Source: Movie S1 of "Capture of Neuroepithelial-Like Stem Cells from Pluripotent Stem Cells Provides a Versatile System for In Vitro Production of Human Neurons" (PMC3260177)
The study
The authors derive neural stem cell lines, called lt-NES cells, from several human embryonic and induced pluripotent stem cell lines in two laboratories, and compare their growth, marker expression and differentiation.

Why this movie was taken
It is part of the basic description of the cells under expansion conditions. It shows line AF22 at passage 21, derived from induced pluripotent stem cells made from adult skin fibroblasts (retroviral Oct4, Klf4, Sox2). Cells were plated at low density; the standard expansion culture is adherent, on poly-ornithine and laminin, with FGF2 and EGF. Single panel, greyscale, apparently label-free transmitted light; no fluorescent marker is mentioned. Imaged with an Incucyte system, one picture every 15 min. The caption says 59 h; the printed clock, which fits days:hours:minutes, runs from 00:00:00 to 02:09:45, about 57.75 h. Scale bar 100 µm.

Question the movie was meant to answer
How do the number, shape, movement and spatial arrangement of the cells change, if at all, during expansion culture after low-density plating?

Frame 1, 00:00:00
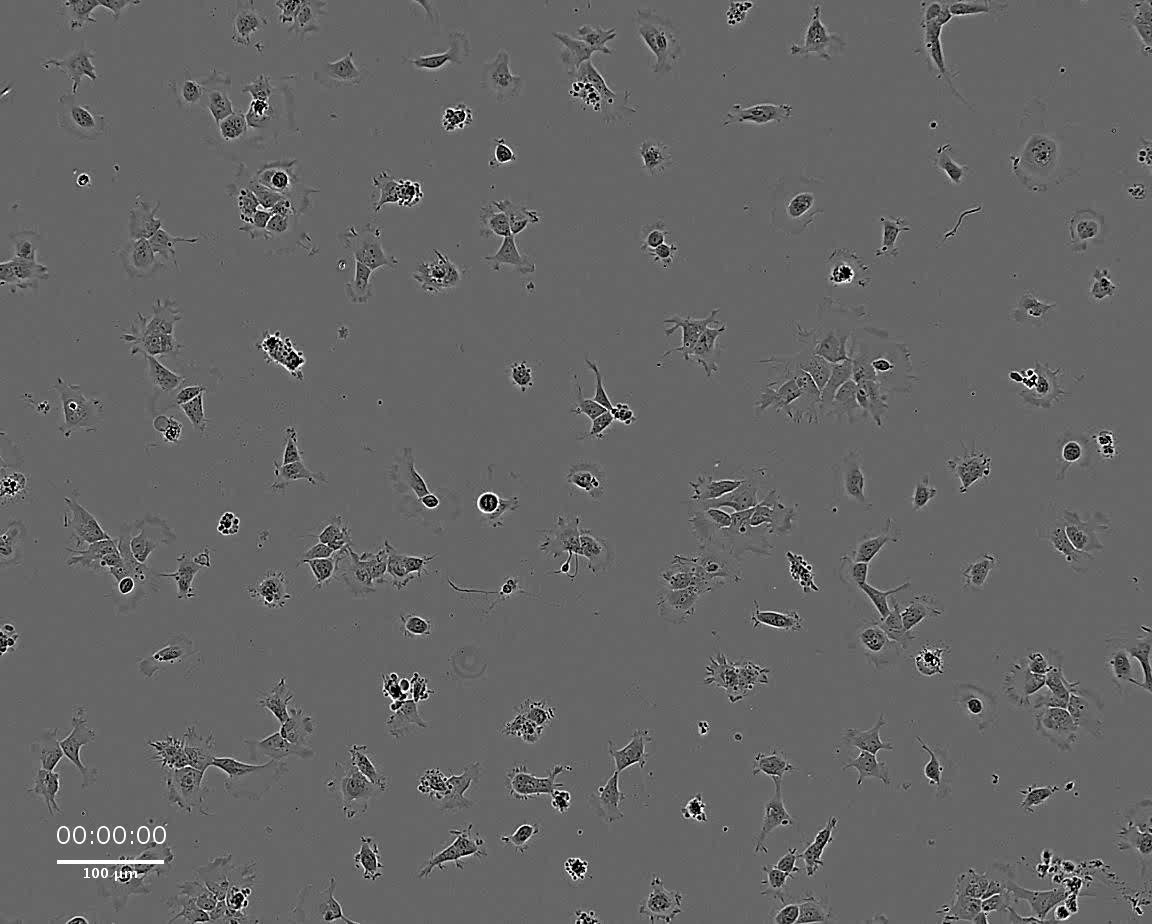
These are human neural stem cells, reprogrammed from skin fibroblasts to pluripotency and then steered into a neural fate. They normally hold to laminin through integrins while FGF2 and EGF, acting largely through the MAPK pathway, keep them dividing and restrain differentiation. In other work, established cultures of this type form small rosettes (PMC8121988), with apical junctions gathered at a shared centre as in the neural tube. Sparse plating strips away most neighbour contact, so the film tests whether the cells can survive, divide, migrate and rebuild that arrangement from near isolation.

At the start, roughly 200 survivors have attached and are scattered singly or in islands of two to about ten, leaving about three quarters of the laminin bare. Many have spread into polygons with short spiky protrusions and thin lamellae, so adhesion is well under way; where they touch, they abut closely, but no rosette is evident. Other cells are rounded and knobbly, probably blebbing while they recover from dissociation and have not yet spread, though some may be dying. One smooth, round cell contains paired dark bars, suggesting separating chromosomes and hence a cell already in division. Another bears long, thin processes and looks neuron-like, perhaps a spontaneously differentiating cell, but shape alone cannot establish that.

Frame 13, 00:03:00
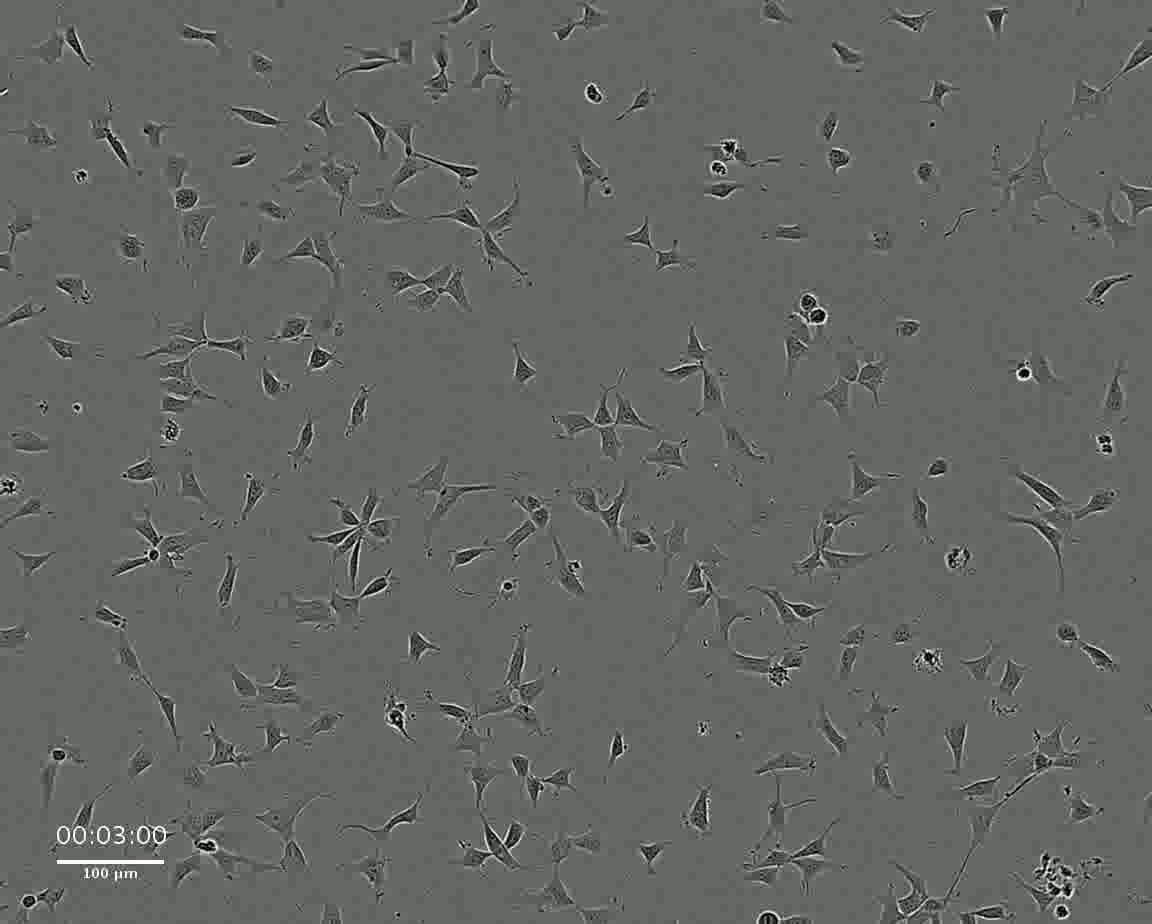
The cells have switched from settling to crawling, and some are already regrouping. Most knobbly cells flattened within the first half hour, including a large clump that became a small spread island, so their blebbing was largely recovery from dissociation; a few stay knobbly and immobile and are probably dead. The broad polygons have narrowed into spindles and triangles with a leading lamella and trailing tail, and the tight islands have loosened as their members moved out over bare laminin. This probably reflects Rac-driven protrusion at the front and myosin contraction at the rear, perhaps encouraged by the growth factors.

Several groups now meet tip to tip, cell bodies radiating from a shared point. One star gathered between 00:01:30 and 00:02:00 and has held since; another, near the centre of the field, began as a four-cell island that drew in a blebbing member and has radiated since about 00:01:00 with nothing bright at its hub. These could be early rosettes, with cadherin junctions at the hub, but nothing here labels apical identity.

The cell with separating chromosomes had given way to flat cells within 15 minutes, so a division can finish and re-spread that fast. The neuron-like cell has not crawled or spread at all, unlike its neighbours.

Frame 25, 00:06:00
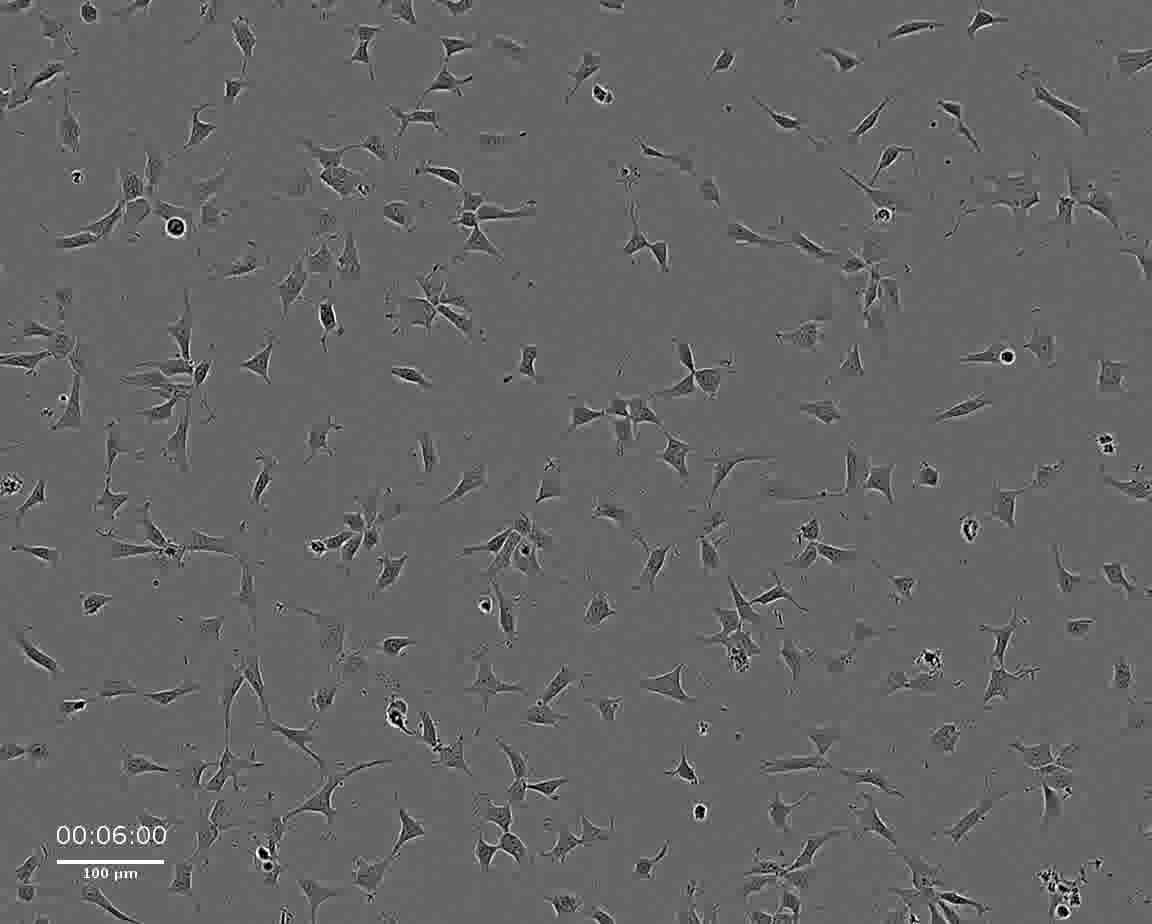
The cells are now dividing while they crawl and hold loose groups together. Beside one loose group, a flat cell rounded up by 04:30, split into two round daughters by 05:00, and both had flattened by 05:15, so detachment, cleavage and re-adhesion took about 45 minutes. Rounding probably reflects focal-adhesion disassembly and a stiffened actomyosin cortex, which make room for the spindle. Elsewhere another pair appeared and re-spread, and a round cell now looks about to divide.

One cell rounded near the meeting point of a small radiating group at 05:30 and has since given way to compact cells there. In the neural tube, progenitors divide at the apical surface, so this hints at rosette-like behaviour, but one case could be chance.

Several stars persist. The most striking one became a looser fan after a small knobbly body reached it around 04:15 and lodged among its arms, whereas the star near the centre of the field still radiates. Hubs therefore seem adhesive but remodel, while single cells keep roaming and changing shape. Coverage is still sparse; a few divisions have not visibly filled the dish.

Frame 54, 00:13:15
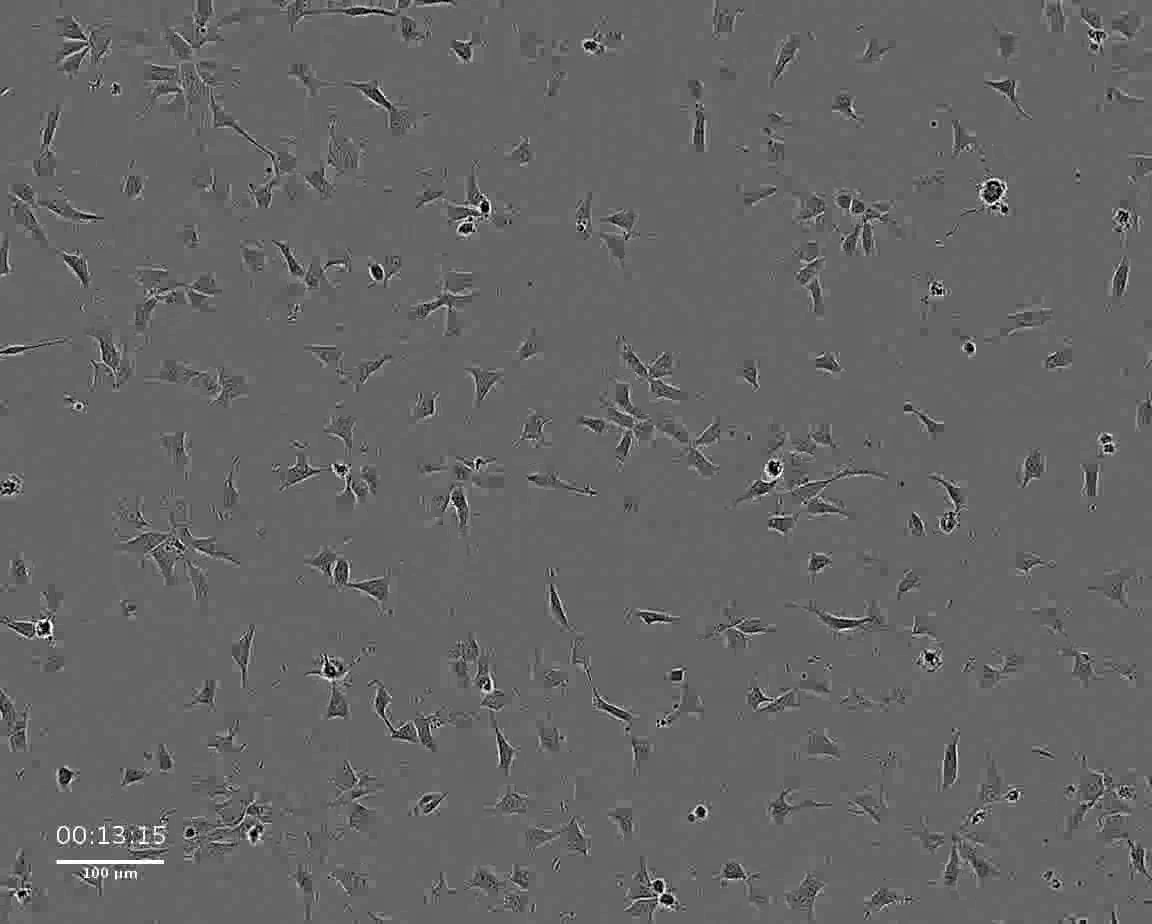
The cells are increasingly sorting into small radial communities while others keep roaming. The star around a granular hub has stayed put since about 03:00 although its arms changed: by 10:45 about eight cells radiated from it, and it has since broadened. The hub therefore outlasts particular contacts, as expected if cadherin junctions and actomyosin hold the tips together while the outer ends crawl. Its granules could be debris trapped among the cells, but the star near the centre of the field has also held for over twelve hours, exchanging and reshaping arms, with no bright body at its meeting point. Cell adhesion alone therefore seems able to keep a community together, though an apical centre is not proven.

In the lower left, a stretched network of long cells drew together into a radiating cluster by 12:00, probably through traction along its contacts, then loosened again. Rounded cells appeared in or beside this hub around 09:30 to 10:45, modestly supporting division near the centre.

Not every round cell is dividing, however: one bright body has stayed rounded and fixed in place since the start, far longer than the earlier division of under an hour, so it is probably dead or poorly attached. Open laminin still dominates, so regrouping is clearer than growth.

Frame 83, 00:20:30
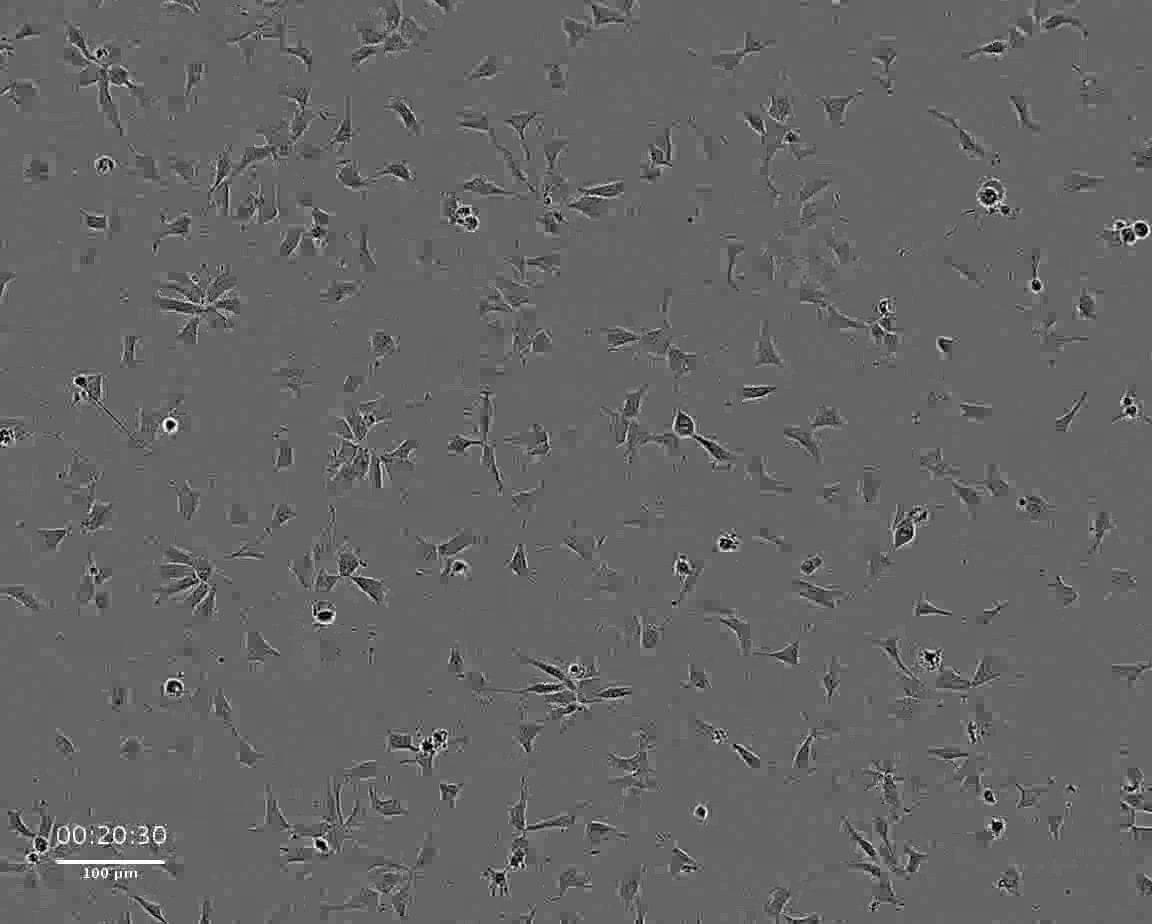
The cells are now dividing inside their radial communities as well as rebuilding them. At the long-lived granular hub, a cell touching the centre rounded by 16:00, was a tight pair at 16:15, and by 17:00 its place was filled by short wedge-shaped cells tapering to the same point, so the daughters probably rejoined the group. Neural progenitors are known to divide at the apical surface (PMC5122735), so this resembles rosette behaviour, though apical polarity is still unproven. The community stretched into a loose network by 18:00 and has since packed into a flower again, probably as actomyosin tightens cadherin contacts at the cell tips. A similar flower took shape above it by about 17:00.

The structures are reversible even when long-lived: the star near the centre of the field, which had radiated since the first hours, held until about 17:45, then frayed into a few linked cells. Another cluster, toward the bottom, has crept about 60 µm with a persistently bright body at its centre, so its neighbours may be clinging to, or dragging, a dying cell.

One body below the long-lived star stayed rounded for seven hours, probably dying or detached. Much laminin remains bare, so organisation is outpacing visible growth.

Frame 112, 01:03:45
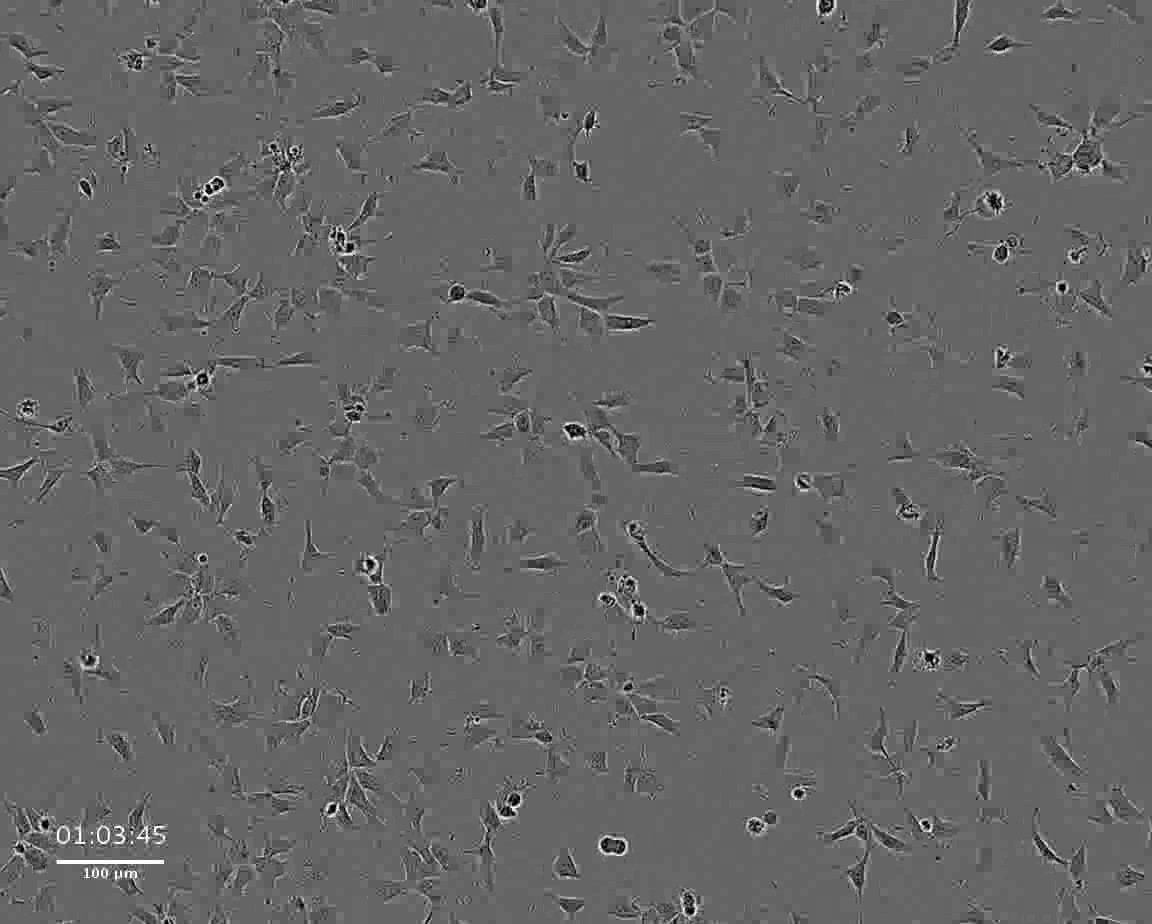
The population is dividing more visibly, while its radial communities keep dissolving and re-forming. The upper-left flower opened into a half-fan within 75 minutes and had dispersed by 23:00; the central-lower star was also gone by then. The long-lived granular hub still has cells around it, though more loosely. Cadherin contacts in the shorter-lived groups therefore seem easily overcome by crawling.

Large, smooth round cells, probably mitotic, appear and flatten away. One stood against a small group at 01:01:15; rounded bodies lay at the same spot at 01:01:45 to 01:02:00 as long cells converged on it, and by 01:02:30 a compact flower had formed there. By 01:03:45 it had thinned to a few cells around a bright body. This modestly supports division near a centre, but bright bodies were there before the smooth cell rounded, so neighbours gathering around a dying cell could also create the pattern. A tightly apposed round pair, low in the field, looks like late cytokinesis.

Cells now seem somewhat denser, suggesting slow net growth, although migration contributes and bare laminin remains. Persistent bright bodies suggest some loss continues.

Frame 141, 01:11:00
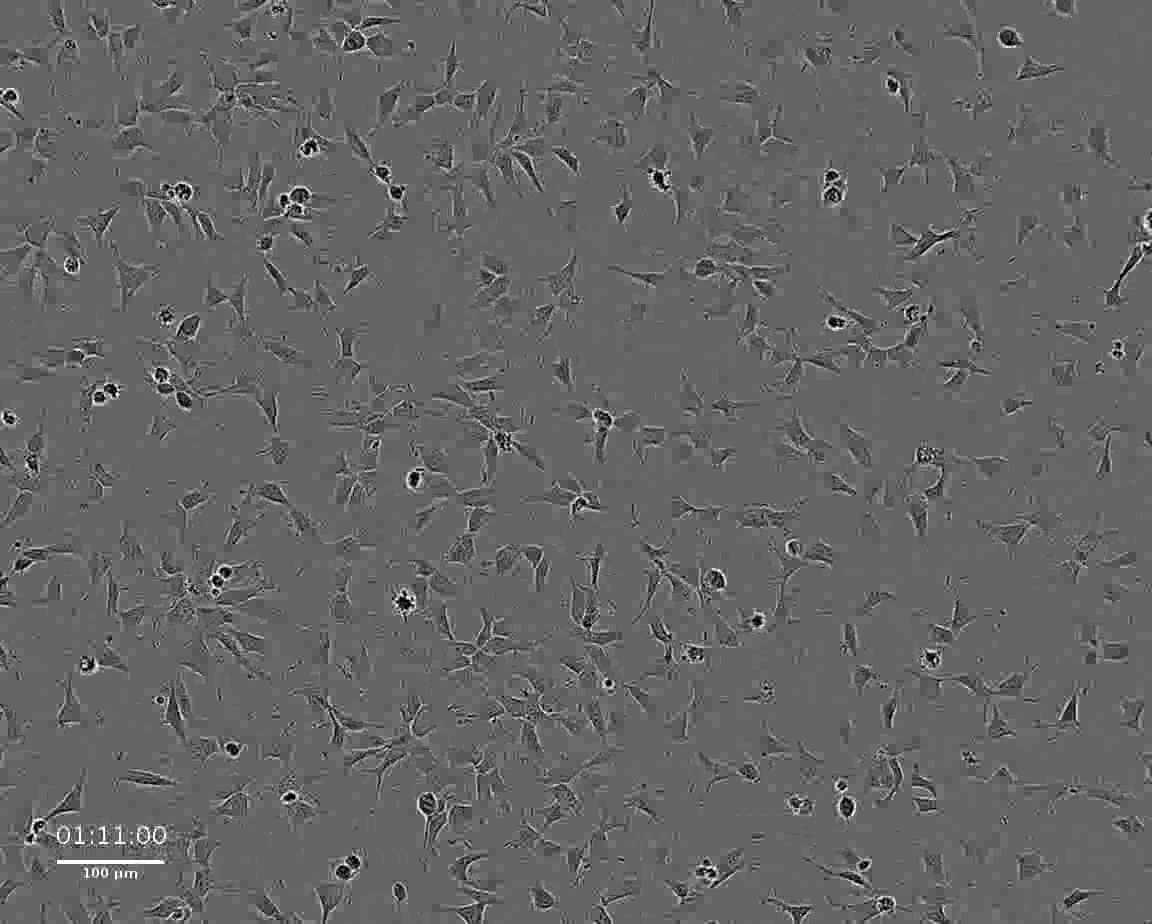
The cells of the granular hub are now dividing at its edge and keeping their daughters close. One rounded against the hub by 01:07:15, was two by 01:07:30 and had flattened by 01:07:45. Another, showing a dark bar like a metaphase plate at 01:10:00, was a tight pair at 01:10:15 and had flattened by 01:10:30; a third round cell beside it became two small bodies by 01:11:00. The hub barely shifts and again has elongated cells radiating from it. Repeated division at one centre is what progenitors dividing at an apical surface would produce, though without polarity markers it remains only a resemblance. A small dark body at the same hub stays rounded throughout, so not every round cell here is mitotic.

A radial group can also travel as a unit. A fan above the centre, with cell bodies splayed from a narrow common edge, emerged from a larger group and moved roughly 100 µm toward the upper edge, mostly by 01:08:45, while its cells swung through about a quarter turn. Junctions probably hold the tips together while protrusions exert coordinated traction, though members may also be exchanged.

The round pair low in the field had gone by 01:05:00, consistent with cytokinesis and re-spreading. Divisions like these probably explain much of the denser coverage, although bare laminin remains.

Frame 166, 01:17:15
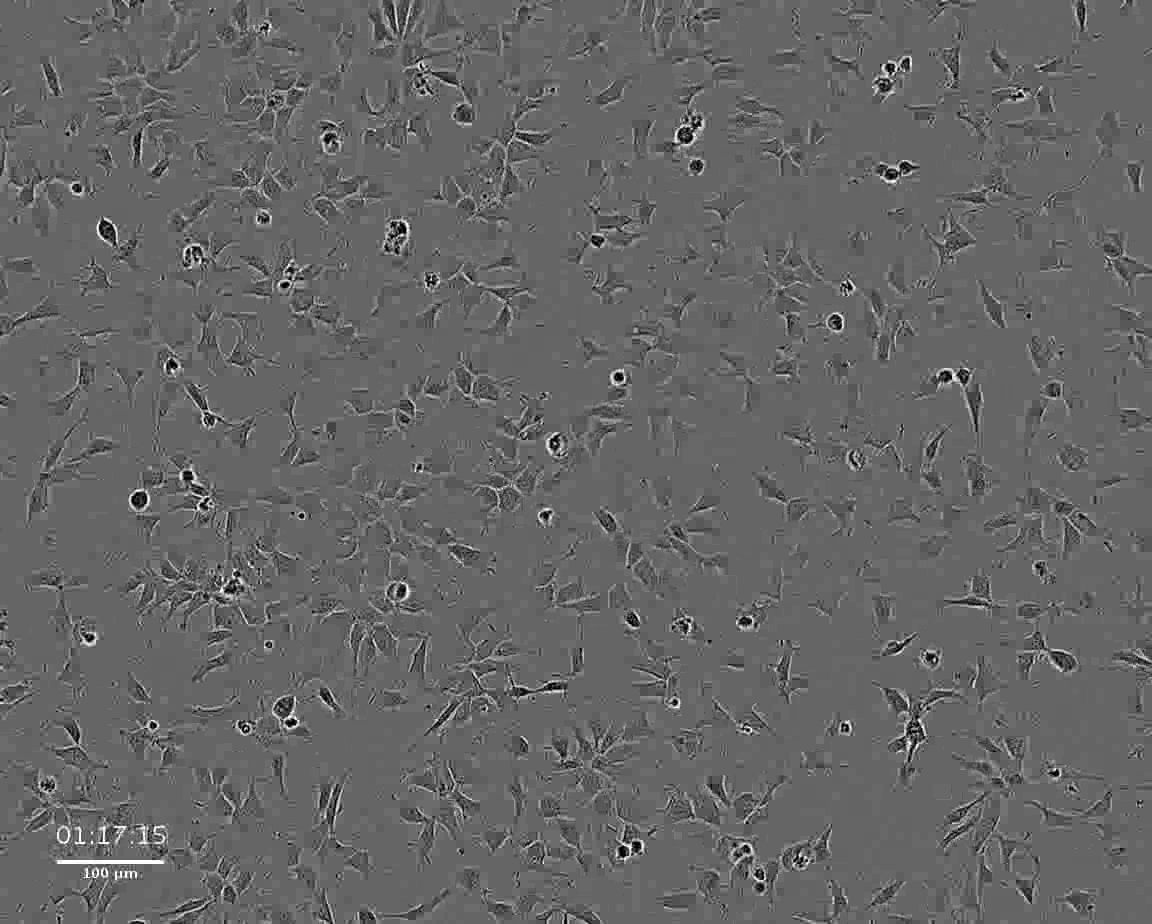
The cells of the long-lived granular hub, in the lower left, have packed more tightly and kept that centre while remodelling around it. An irregular bright body appeared there at 01:11:15, just after divisions at the same spot, and within two hours many short wedge-shaped cells surrounded it. The centre has since moved little while the cells spread into a lopsided, elongated cluster, so tip contacts probably hold under actomyosin tension while outer ends keep crawling. Because the community was already radiating before the bright material arrived, that material did not found it; it may be a hub cell dying in place or debris trapped there, and does not prove an apical lumen.

Division around this hub continues: a cell just below it rounded at 01:11:30, was a pair at 01:11:45 and had flattened by 01:12:00. Several smooth round cells stood around it at 01:15:00 and had re-spread within an hour or so, as expected of mitoses. A body to its right stayed rounded for more than five hours, so it is probably not dividing.

Another star, low in the centre, had formed by 01:15:15 and has held for two hours. The cells now look denser on the left, but bare laminin persists.

